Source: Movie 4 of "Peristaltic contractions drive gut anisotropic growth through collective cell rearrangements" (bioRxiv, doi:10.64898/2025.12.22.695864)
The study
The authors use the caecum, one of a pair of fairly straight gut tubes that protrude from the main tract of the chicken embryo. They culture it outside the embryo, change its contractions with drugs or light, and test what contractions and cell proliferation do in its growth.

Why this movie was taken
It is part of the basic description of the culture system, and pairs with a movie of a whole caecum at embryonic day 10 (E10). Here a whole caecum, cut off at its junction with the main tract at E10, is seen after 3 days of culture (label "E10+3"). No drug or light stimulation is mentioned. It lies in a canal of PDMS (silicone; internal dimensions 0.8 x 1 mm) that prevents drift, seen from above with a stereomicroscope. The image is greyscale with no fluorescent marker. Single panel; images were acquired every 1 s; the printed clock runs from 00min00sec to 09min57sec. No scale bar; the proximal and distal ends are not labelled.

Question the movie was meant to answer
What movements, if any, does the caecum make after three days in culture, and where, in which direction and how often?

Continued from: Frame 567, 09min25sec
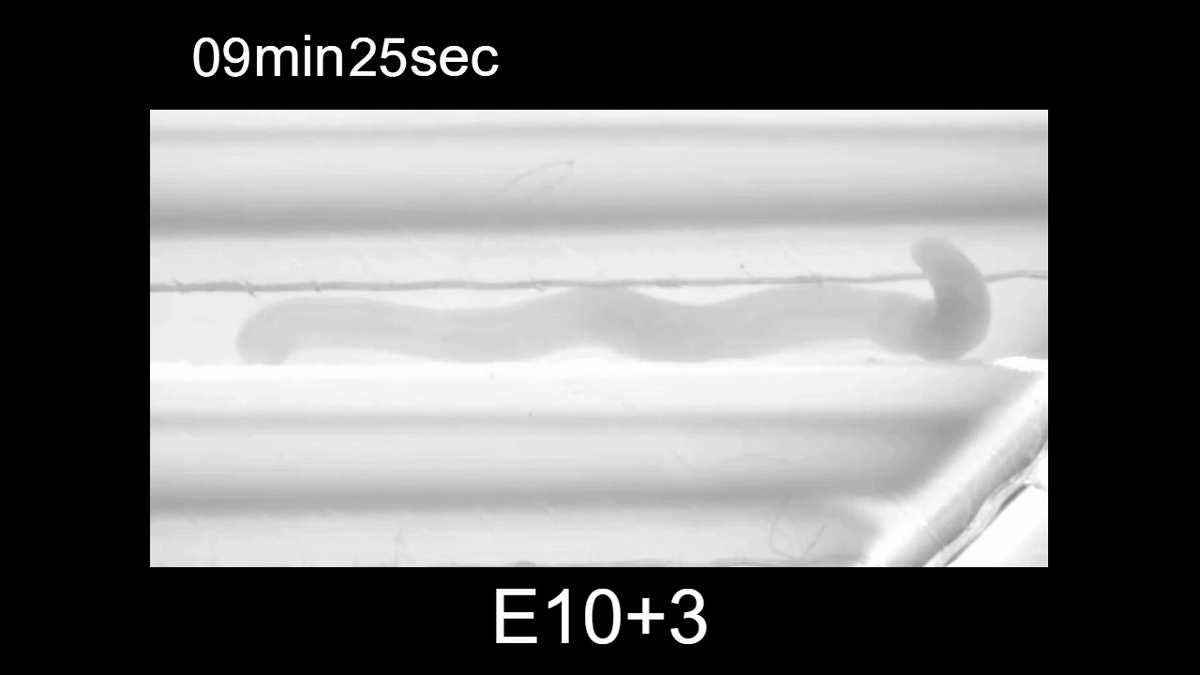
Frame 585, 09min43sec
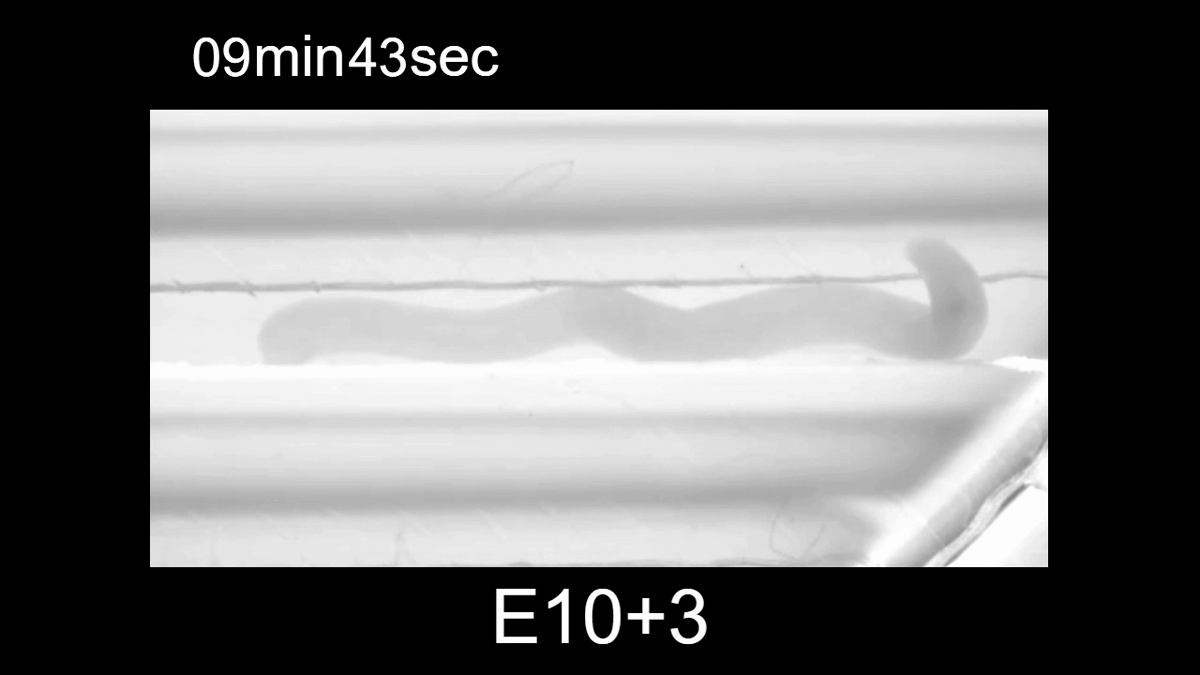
The straight half of the caecum relaxes from its new squeeze, and the contraction crosses the middle. Its slim ring runs inward at roughly a third of a tube width per second, crosses at about 9 min 37 sec, and has become the sharp dip in the hooked half by 9 min 43 sec. No dark patch travels with it, since the content has already been swept to the hook. The free end recoils by about a third of a tube width in two quick steps, the second as the ring crosses the middle. Release of circular muscle behind the ring probably allows this, and pull from the contracting middle could add to it.

At the hook, the preceding wave arrives at the bend by about 9 min 35 sec. The broad darkness there shrinks to a small, compact spot while the bend shifts little. Fixed tissue overlap would not change this way; content squeezed into a smaller space would. Contraction at the bend therefore probably continues, though the spot has not yet clearly moved into the arm.

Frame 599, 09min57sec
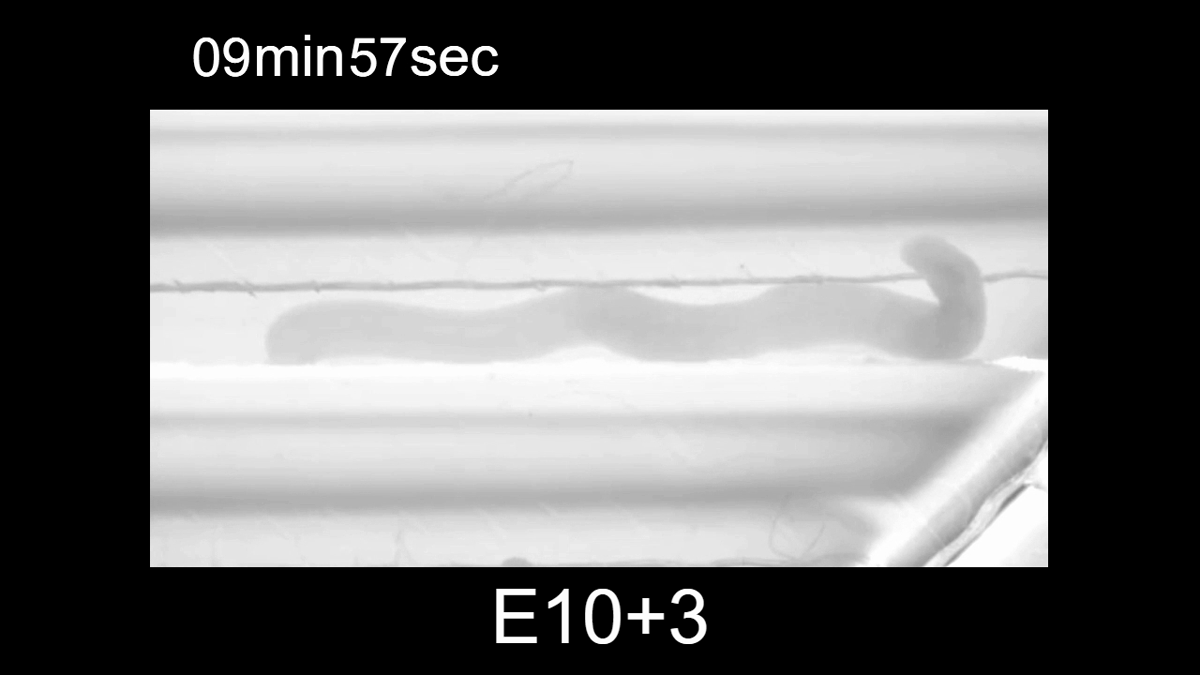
The caecum ends the recording with activity in two places: a contraction pushing into the hook's arm and another wave crossing the hooked half behind it. Between 9 min 47 sec and 9 min 57 sec the arm slims just beyond the bend and its tip curls further toward the shaft, while the dark spot shifts tipward and spreads. Circular muscle there is probably being recruited, driving content round the bend.

In the hooked half, the ring of the 9 min 20 sec squeeze moves hookward by about a tube width and the dip broadens behind it. Both ends draw in only slightly, so shortening alone cannot explain this.

Over ten minutes, eight waves cross the middle of the isolated caecum, 24 seconds to nearly two minutes apart: three run away from the hook and five toward it. Others stop short, either behind a recent wave or on meeting one head-on. Activity is thus intrinsic, with starting sites near both ends, as described for excised caeca at E12 [PMC11903454]. The pacemaker cells are not visible here.

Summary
The caecum, cut from the gut and cultured for three days, still contracts without drug or light stimulation. Circular muscle probably squeezes the wall ring by ring, narrowing the tube by roughly a tenth; the displaced wall and fluid lengthen it, and it recoils as the muscle relaxes. Dark patches run ahead of the slim rings. They spread into streaks that stay where a wave leaves them and move only when the next wave comes, so they are probably luminal content and not the contractions.

Both ends start waves. An inward wave from the straight end began at about 0:58 and met a slower one from the hook at about 1:52; both stopped. Three waves then ran from the hook side to the straight end, arriving near 2:52, 4:16 and 5:30. From 6:12 the direction reversed: an inward wave met another hook contraction at about 7:00, and both stopped again. After a quiet minute, inward waves started at about 8:06, 8:30 and 9:20. The first two reached the bend, and the hook's arm slimmed by 9:57. The middle stayed put, which argues against drift.

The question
The movie largely answers it. Eight waves cross the middle, near 1:14, 2:38, 4:06, 5:15, 6:27, 8:23, 8:47 and 9:37, at intervals of 24 seconds to nearly two minutes. Three run away from the hook and five toward it. Two further squeezes of the straight half, near 6:23 and 6:35, fade before the middle, and two hook contractions are stopped head-on. Waves start near the straight free end and in the hook's arm or beside its bend, none in the middle. Other work on caeca separated from the main tract also finds that they contract autonomously [PMC8874353], with starts concentrated near both ends by E12 [PMC11903454]. The ends are unlabelled; the thinner, straight half may be proximal, since the proximal half is thinner in E9–E12 caeca [PMC11903454], but this is a guess. Without a scale bar, speeds are in tube widths.

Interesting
1. Waves change speed about fourfold near the middle, in both directions: about a third of a tube width per second in the straight half, under a tenth in the hooked half. Muscle coupling, wall thickness or recovery may differ between halves. Sure of the difference, unsure of the cause. Calcium imaging and gap-junction blockers would test this.

2. Opposing waves cancel. At 1:52 and 7:00 both fronts stop where they meet, trapping and then releasing the dark content; a third meeting near 4:15 is likely. In other embryonic chick gut, opposing waves annihilate [PMC5319669]. Squeezes ten seconds behind a wave fade, but one 24 seconds behind passes, which suggests a recovery time between these. Few events, so moderate confidence; paced light pulses at set intervals would test it.

3. Waves from the hook dominate from 2:00 to 5:30 and those from the straight end from 6:12. Competing pacemakers could trade control, each wave resetting the other site. Low confidence from ten minutes; longer recordings and cutting the caecum in two would help.

4. Squeezing stretches the organ lengthwise, but the stretch is almost fully reversed: after the quiet minute the straight end lies within a tenth of a tube width of its starting position. Its greater extension at 9:57 is probably unfinished relaxation. Any lasting effect on growth would need tracked wall landmarks over hours.

